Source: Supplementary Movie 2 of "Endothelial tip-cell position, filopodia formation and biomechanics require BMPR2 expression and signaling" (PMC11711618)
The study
The authors test what BMPR2, a type II receptor for bone morphogenetic proteins, does in endothelial cells during blood vessel sprouting, using zebrafish embryos and cultured human endothelial cells in 2D and 3D.

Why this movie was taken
It is a live 2D gap closure (migration) assay. The cells are the human endothelial line EA.hy926, either wild type (BMPR2 wt, green) or with BMPR2 reduced by CRISPR/Cas9 (BMPR2 +/-, magenta). The colours only mark genotype; the paper does not say which dyes were used here. They are overlaid on a grey transmitted-light image that looks like phase contrast. Cells were seeded in a two-compartment silicone insert, which was then removed to leave a cell-free gap. Left panel: each genotype was seeded in its own compartment, magenta above the gap and green below. Right panel: equal numbers of both genotypes were mixed and seeded in both compartments. Cells were filmed for 16 h in endothelial activation medium (serum plus growth factors). No clock or scale bar is visible in the frames checked.

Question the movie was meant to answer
How do cells of each genotype move into the gap, when kept apart and when mixed?

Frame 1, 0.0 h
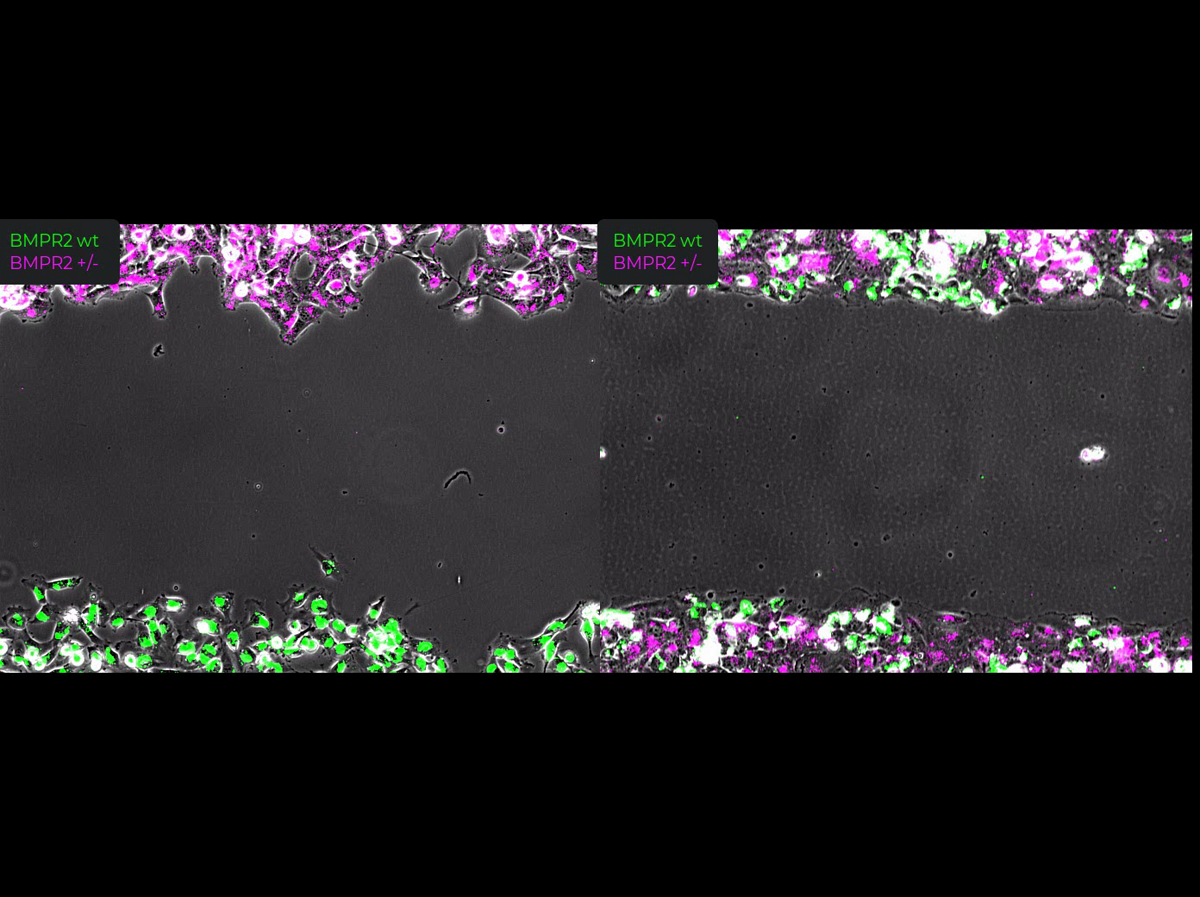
These are two populations of human endothelial cells facing bare substrate, a simplified version of the collective migration that feeds a vessel sprout. Endothelial cells normally invade free space by extending actin-driven lamellipodia and gripping the matrix through integrins, while cadherin junctions couple leaders to followers. BMPR2 pairs with type I receptors to pass BMP signals to SMAD1/5. In earlier work on EA.hy926 clones with one mutated copy, SMAD1/5 responses survived, but TGF-beta responses rose, VE-cadherin gave way to N-cadherin, and contractility and spreading on matrix increased [PMC6927666]. A mechanical change is therefore as plausible as a weaker BMP signal. Separate seeding shows how each genotype advances among its own kind; mixing asks whether any difference persists when neighbours differ.

At the start the gaps are almost empty. The BMPR2 +/- cells form a mostly connected sheet with a scalloped edge, and a few cells already extend broad or tapered protrusions. The wild-type cells opposite are sparser, with spaces between them, one cell ahead of the rest and a break in their margin. This probably reflects seeding or attachment, but density and cell contact themselves affect migration. In the mixed culture both genotypes reach the dense, straighter margins, but wild-type label already makes up a larger share right at the rim than just behind it on both sides, so wild-type cells start with a head start. Many phase-bright, rounded cells there are probably incompletely spread or loosely attached.

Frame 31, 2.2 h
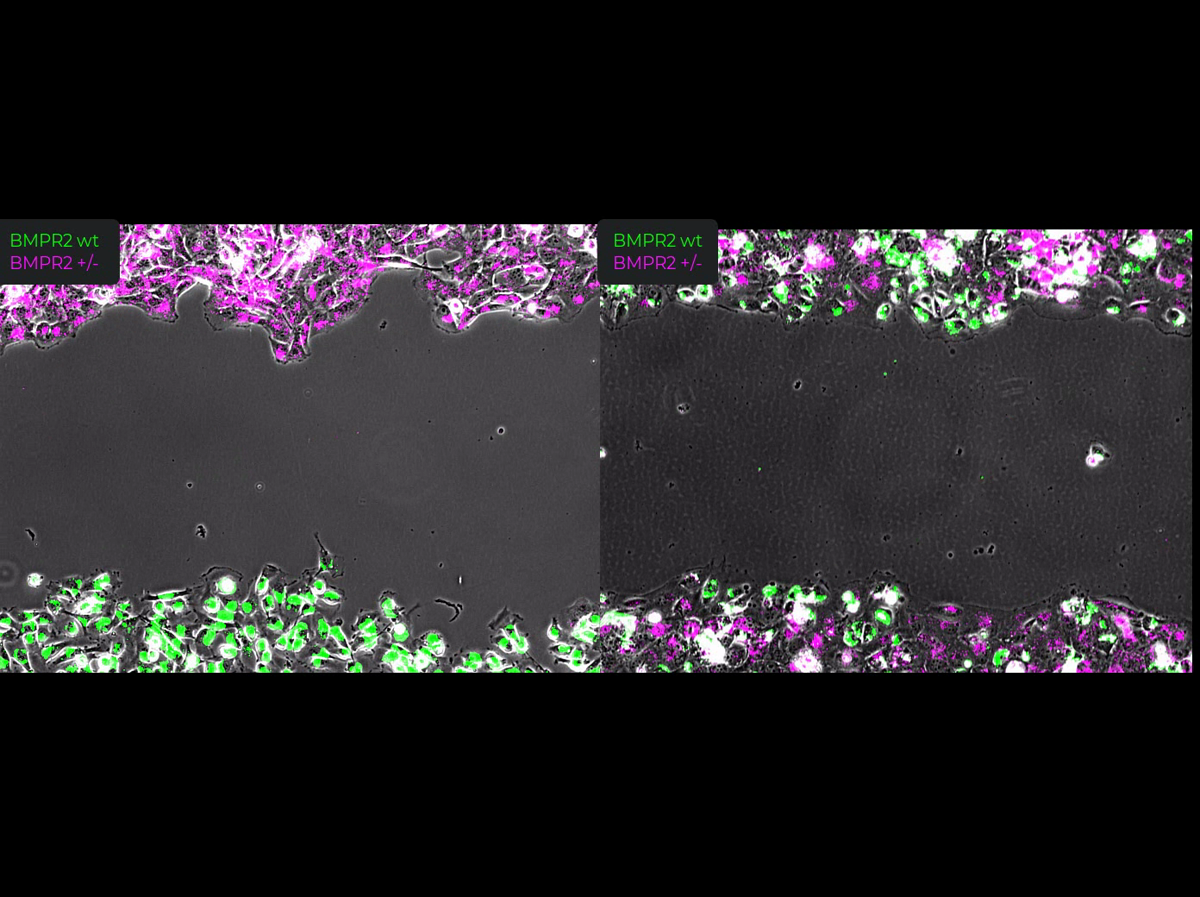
Both separate populations are shifting from settled margins to active migration, but in different ways. The BMPR2 +/- sheet advances modestly as a continuous front. Its foremost lobe pushes farther out and the flanking margin broadens into thin lamellae, while the deep bays persist, so cells are probably being pulled along through junctions with their neighbours.

The wild-type cells mainly consolidate. Cells from behind fill the spaces and the break in the margin, and edge cells raise thin, ruffled lamellipodia. The isolated leader sends out a long, slender process that lengthens until about 1.9 h, then shortens, while its cell body barely advances and followers catch up with it. This suggests probing without adhesion firm enough to haul the body forward. Several wild-type cells round up, which could be mitosis or weakened attachment.

The mixed margins advance almost as far as the separate ones, about 5% of the gap width per side, but unevenly. The wild-type cluster on one margin bulges forward behind a thin shared lamella, while neighbouring stretches lined by BMPR2 +/- cells move much less. That is a first sign of a local difference within one dish, though the cluster began at the rim. In the separate culture, unequal starting density still prevents attributing differences to BMPR2.

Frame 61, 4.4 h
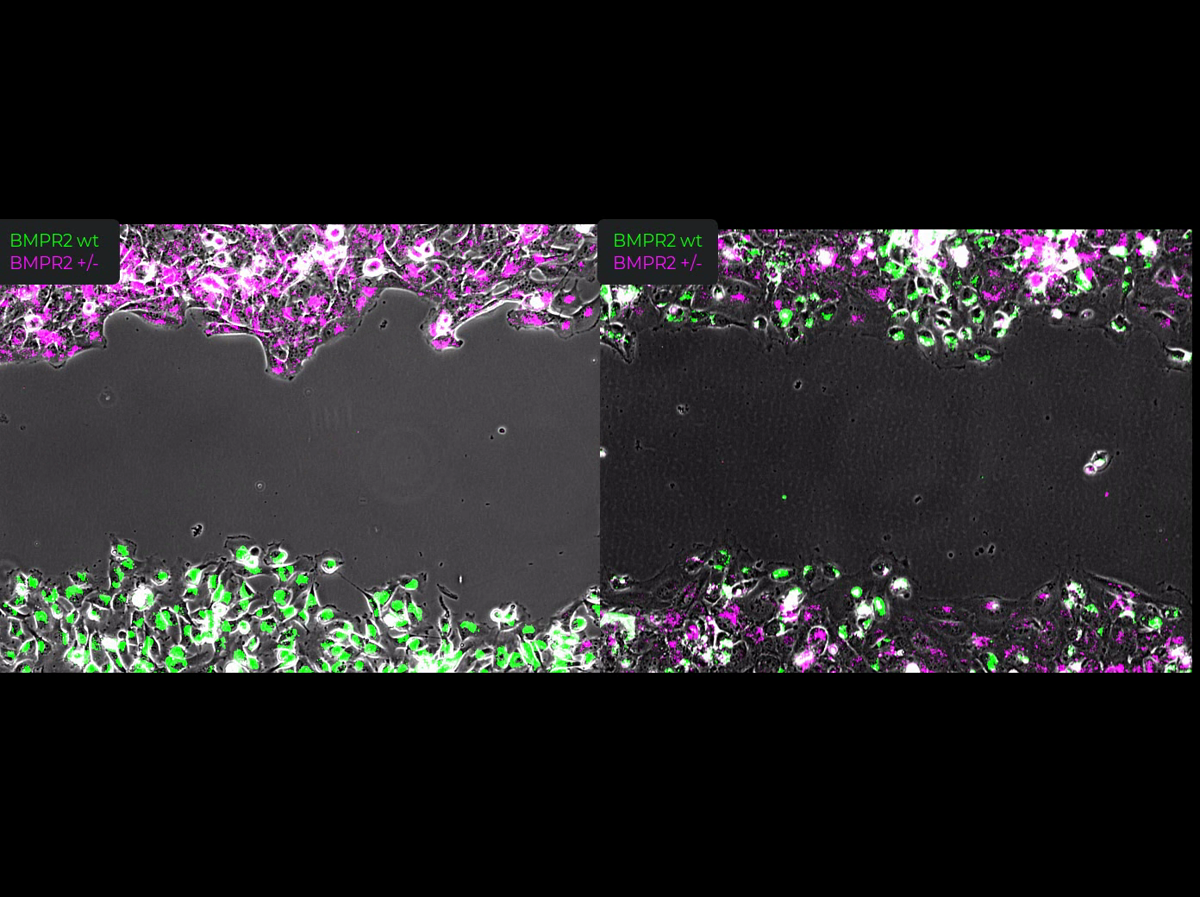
The wild-type population has moved from consolidating to invading, mostly as individual leaders with followers, though its average front still gains no more ground than the opposing sheet. The former leader lost its long process by 3.0 h and dropped back, while a neighbour with a broad, ruffled lamellipodium overtook it. This supports the earlier idea that its thin process was a poorly anchored probe. Another edge cell pushes out with several cells trailing it in a column. Cells have also largely filled the margin's break, probably through looser, more changeable contacts than in the opposite sheet.

The BMPR2 +/- cells keep the same lobe in front and advance as a sheet. The bays between lobes now have smooth, concave rims lined by elongated cells, suggesting contractile tension shared across junctions, though actin is not labelled. More cells round up behind the front, perhaps for mitosis.

The mixed fronts advance as fast as the separate ones. Wild-type cells lead the forward bulge, which has gained about 19% of the gap width since the start, while a stretch of the opposite margin lined by flat BMPR2 +/- cells has gained about 5% and is becoming a shallow bay. The cluster's starting position helps, so this is not yet evidence of competition.

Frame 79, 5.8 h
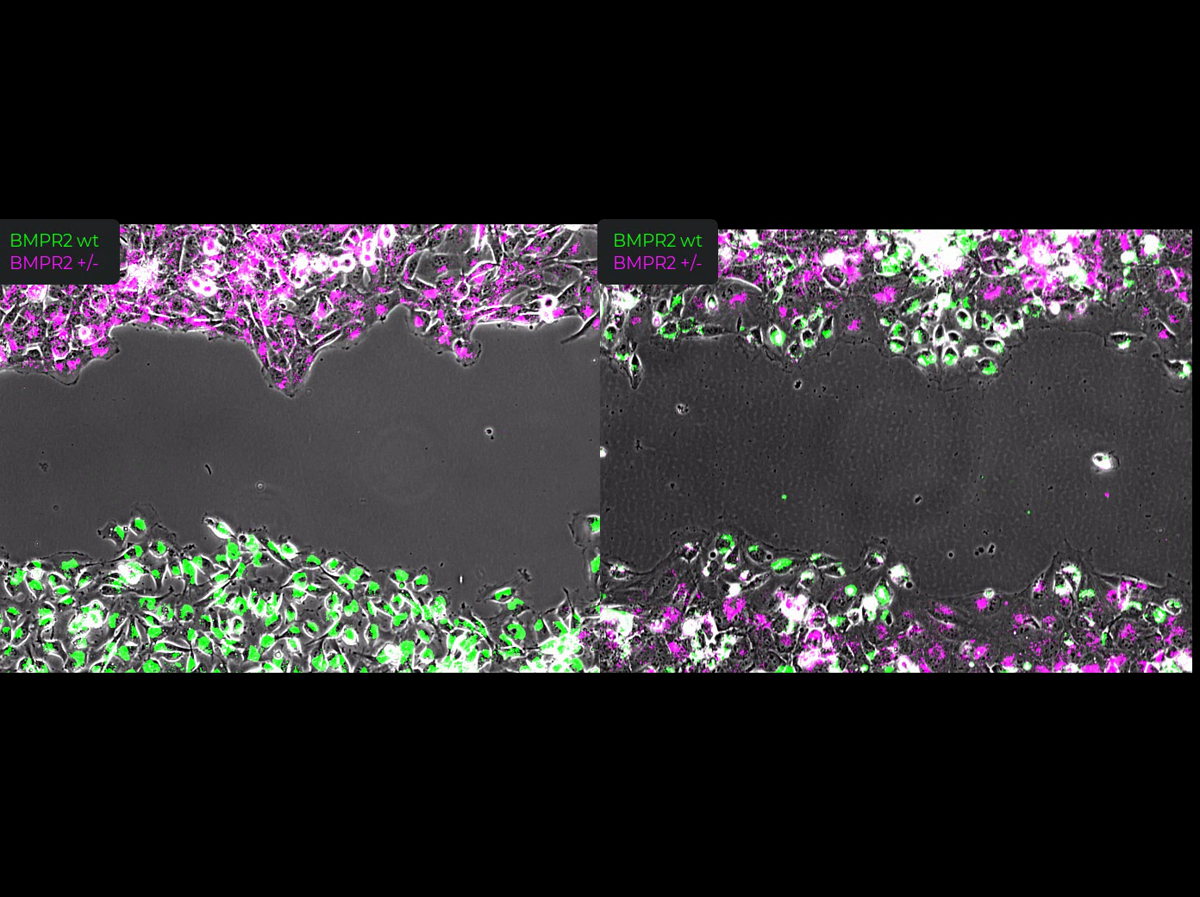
The wild-type population is closing ranks as it advances, so its front now looks more like a cohesive sheet. Early in the interval a thin strand linked an edge cell to a neighbour across an open space. By 4.9 h the strand is gone, and by 5.3 h followers have filled the space. One front cell then elongates toward the gap by 5.8 h, probably having polarized to pull with its lamellipodium. My "individual leaders" description therefore applies less well now: followers are helping to extend the front.

The BMPR2 +/- sheet also moves forward, but from about 5 h the wild-type front is the faster. The sheet's leading lobe sharpens into a wedge with cells packed behind the tip, while the neighbouring bays become shallower as their rims advance. That fits tip traction transmitted through junctions. Paired rounded cells behind the front suggest divisions, though none is clearly followed.

The mixed margins keep advancing, the one with the largest wild-type bulge about as fast as the separate wild-type front. On the opposite side the bay lined by BMPR2 +/- cells keeps its smooth edge and gains little. Between two wild-type groups, one flat BMPR2 +/- cell still holds a strip of the edge with its lamella. The forward patches are inherited positions, so nothing yet shows displacement of BMPR2 +/- cells.

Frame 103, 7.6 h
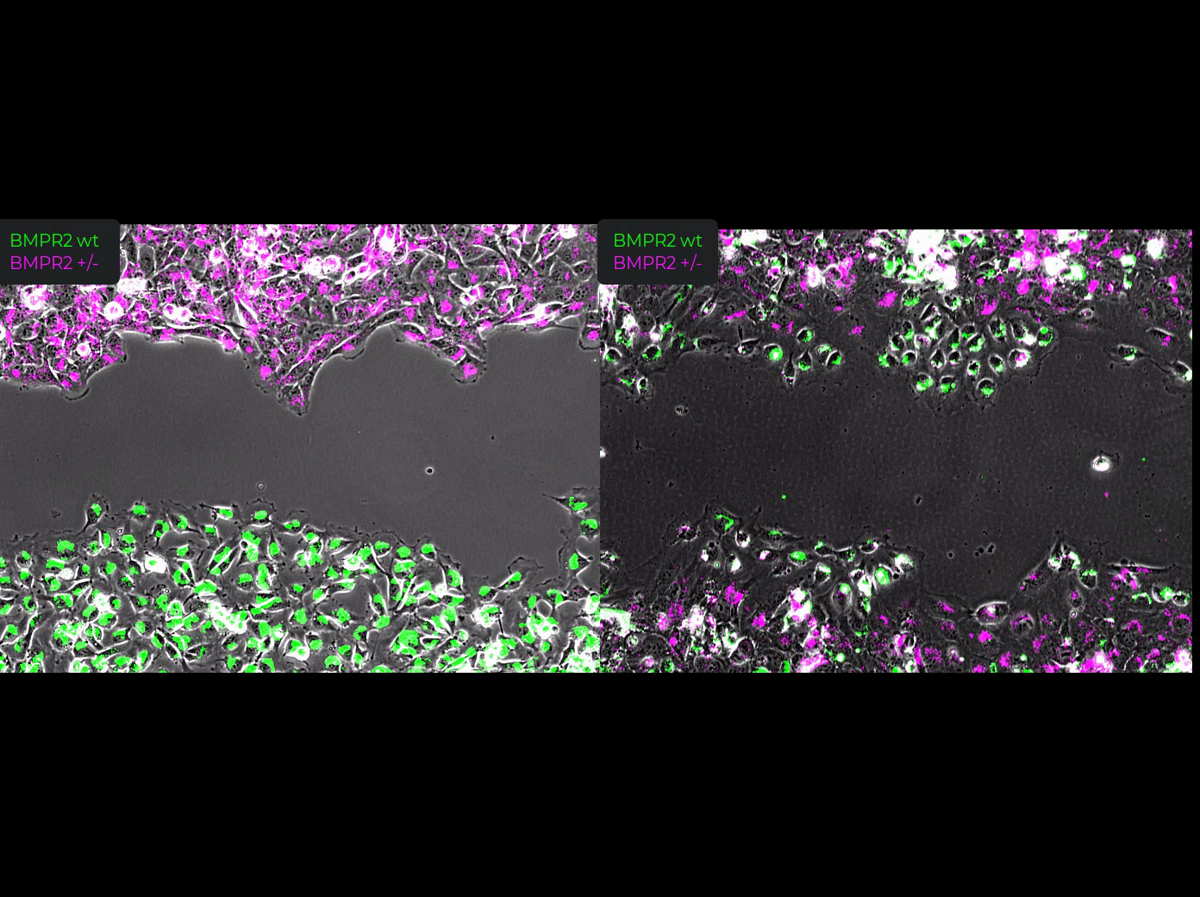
The wild-type front is now advancing through many cells at once, no longer relying on a single leader. The elongated cell I took to be polarizing for traction instead rounds up by 6.4 h, so that reading was premature. Its neighbour overtakes it with a fan-shaped lamellipodium, and it flattens again at the edge by 7.6 h. Two more cells near the front round up at 6.4 h and no longer stand out as rounded by 7.6 h, which fits mitosis or brief de-adhesion. Spaces between the wild-type cells persist behind the ruffled edge, suggesting looser coupling between leaders and followers.

The BMPR2 +/- sheet creeps forward with the same wedge leading, gaining about 4% of the gap width in this interval against about 9% for the wild-type front. Cells line up along the wedge's flanks and the bay rims, consistent with shared tension.

In the mixed culture, wild-type cells in the forward clusters spread and disperse into the gap, while most BMPR2 +/- cells stay behind. The bay lined by BMPR2 +/- cells stalls and even draws back slightly, with a smooth concave rim like those of the separate sheet. Seeing the same rim beside advancing wild-type-rich groups makes a cell-intrinsic difference more likely, although the wild-type head start still confounds it.

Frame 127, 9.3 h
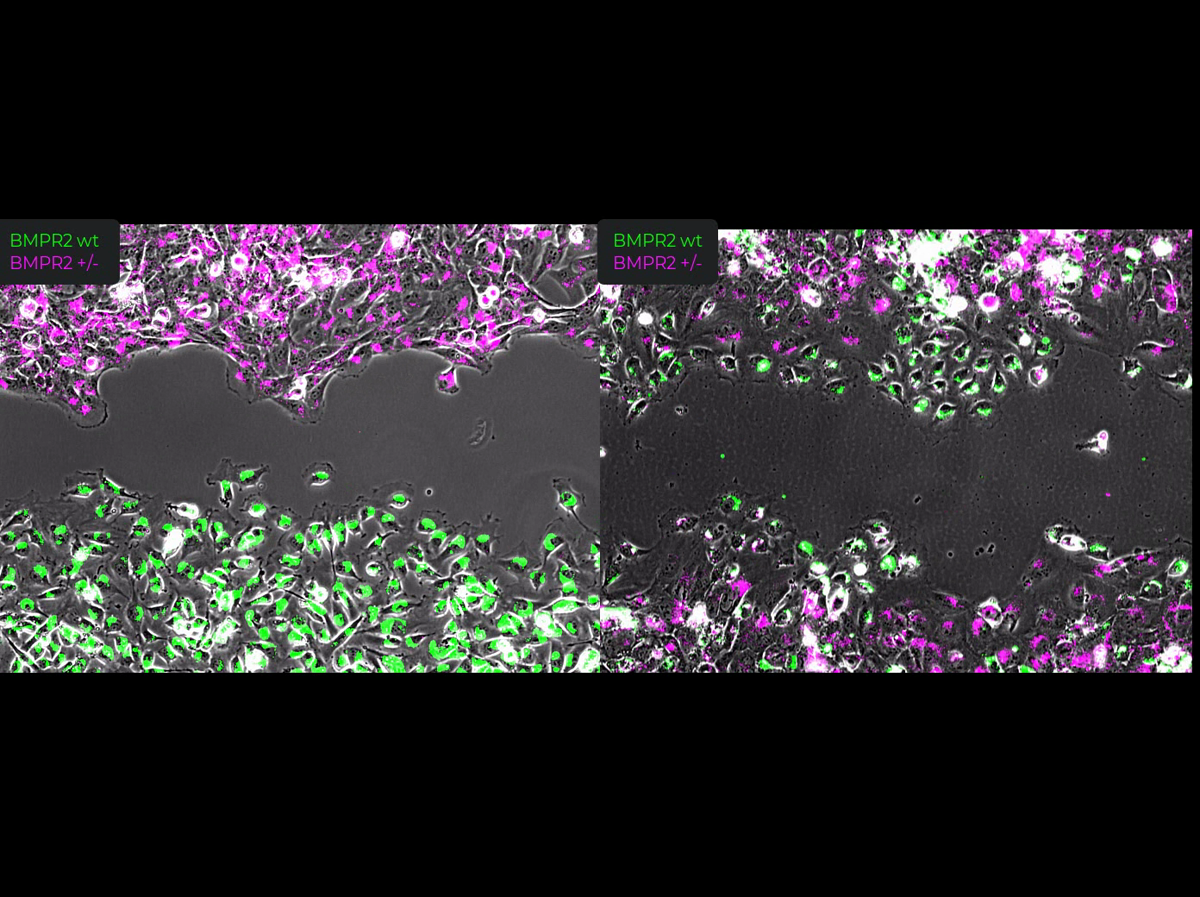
The wild-type front is losing cohesion as its fastest cells outrun their neighbours. By 8.1 h, edge cells with broad lamellipodia have pulled ahead. A pair then moves into the gap still touching each other, while a third cell stretches with a narrow trailing end and by 9.3 h sits alone, rounder, with bare substrate around it. Probably its lamellipodial traction and rear retraction overcame weak junctions. My "cohesive sheet" reading was therefore too strong: followers re-form the edge, but leaders can escape it.

The BMPR2 +/- cells stay connected. Their wedge broadens but its tip gains little ground. A cell just behind the tip is fully rounded by 9.0 h and appears as two apposed bright bodies by 9.3 h, most likely a division. A second leader bulges forward yet remains tethered to the sheet by a narrow neck, which could reflect persistent junctions or just slow release at its rear.

The mixed fronts keep pace with the separate culture overall. From 8.0 h, wild-type cells on either side of the BMPR2 +/- cell that held a strip of edge move ahead of it and toward each other, leaving it only a narrow notch by 9.3 h. Its body also advances, so it is being overtaken rather than pushed back. The opposite bay lined by BMPR2 +/- cells stays almost still.

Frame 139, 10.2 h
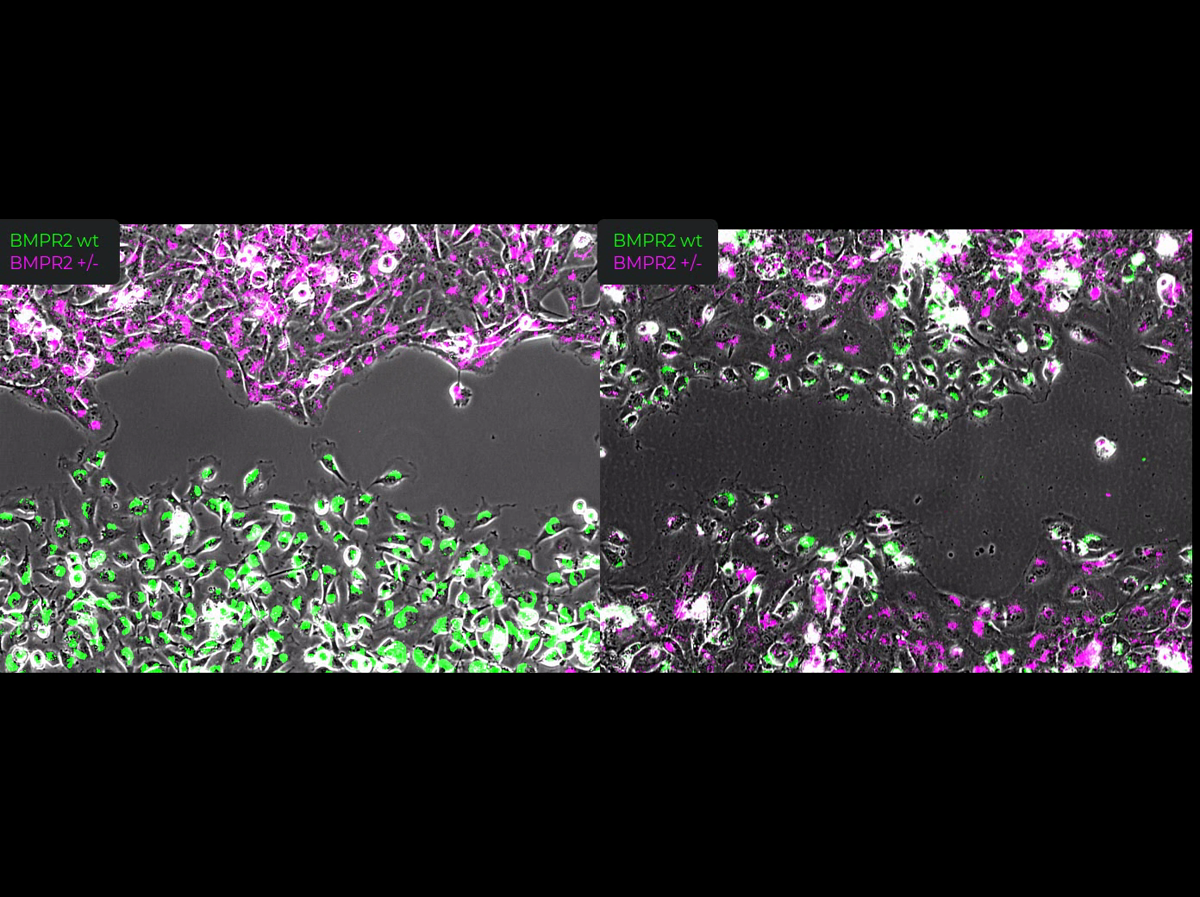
Wild-type leaders are now advancing with clear polarity, and the pair that entered the gap together has come apart. At 9.8 h the two cells still touch by a narrow arch, and by 10.2 h each has its own fan-shaped lamellipodium, so traction probably overcame a weak junction. The isolated third cell repolarizes: rounder at first, it stretches behind a broad leading edge and trails a thin rear as it moves on. It therefore needs no neighbour's pull, while followers keep refilling the front behind.

Another wild-type group almost meets the BMPR2 +/- lobe opposite; contact itself cannot be resolved.

The second BMPR2 +/- leader moves farther out but rounds up, and its neck thins to a thread. That could be a persistent junction or merely a retraction fibre. Behind the wedge tip the two bodies from the earlier rounded cell re-spread, and a neighbour rounded at 9.8 h appears as two lobes by 10.2 h, probably another division. Proliferation is thus adding cells to a sheet that gains little ground.

In the mixed culture the notch closes: by 9.8 h wild-type cells form an unbroken row in front of the BMPR2 +/- cell that had held the edge. This is loss of a front position by overtaking, in one visible place, not proof of active exclusion. The bright object alone in the gap is an attached pair, a rounded body with BMPR2 +/- label on a spreading cell with wild-type label; the spreading partner had sent out a process at 9.3 h and rounds up by 10.2 h.

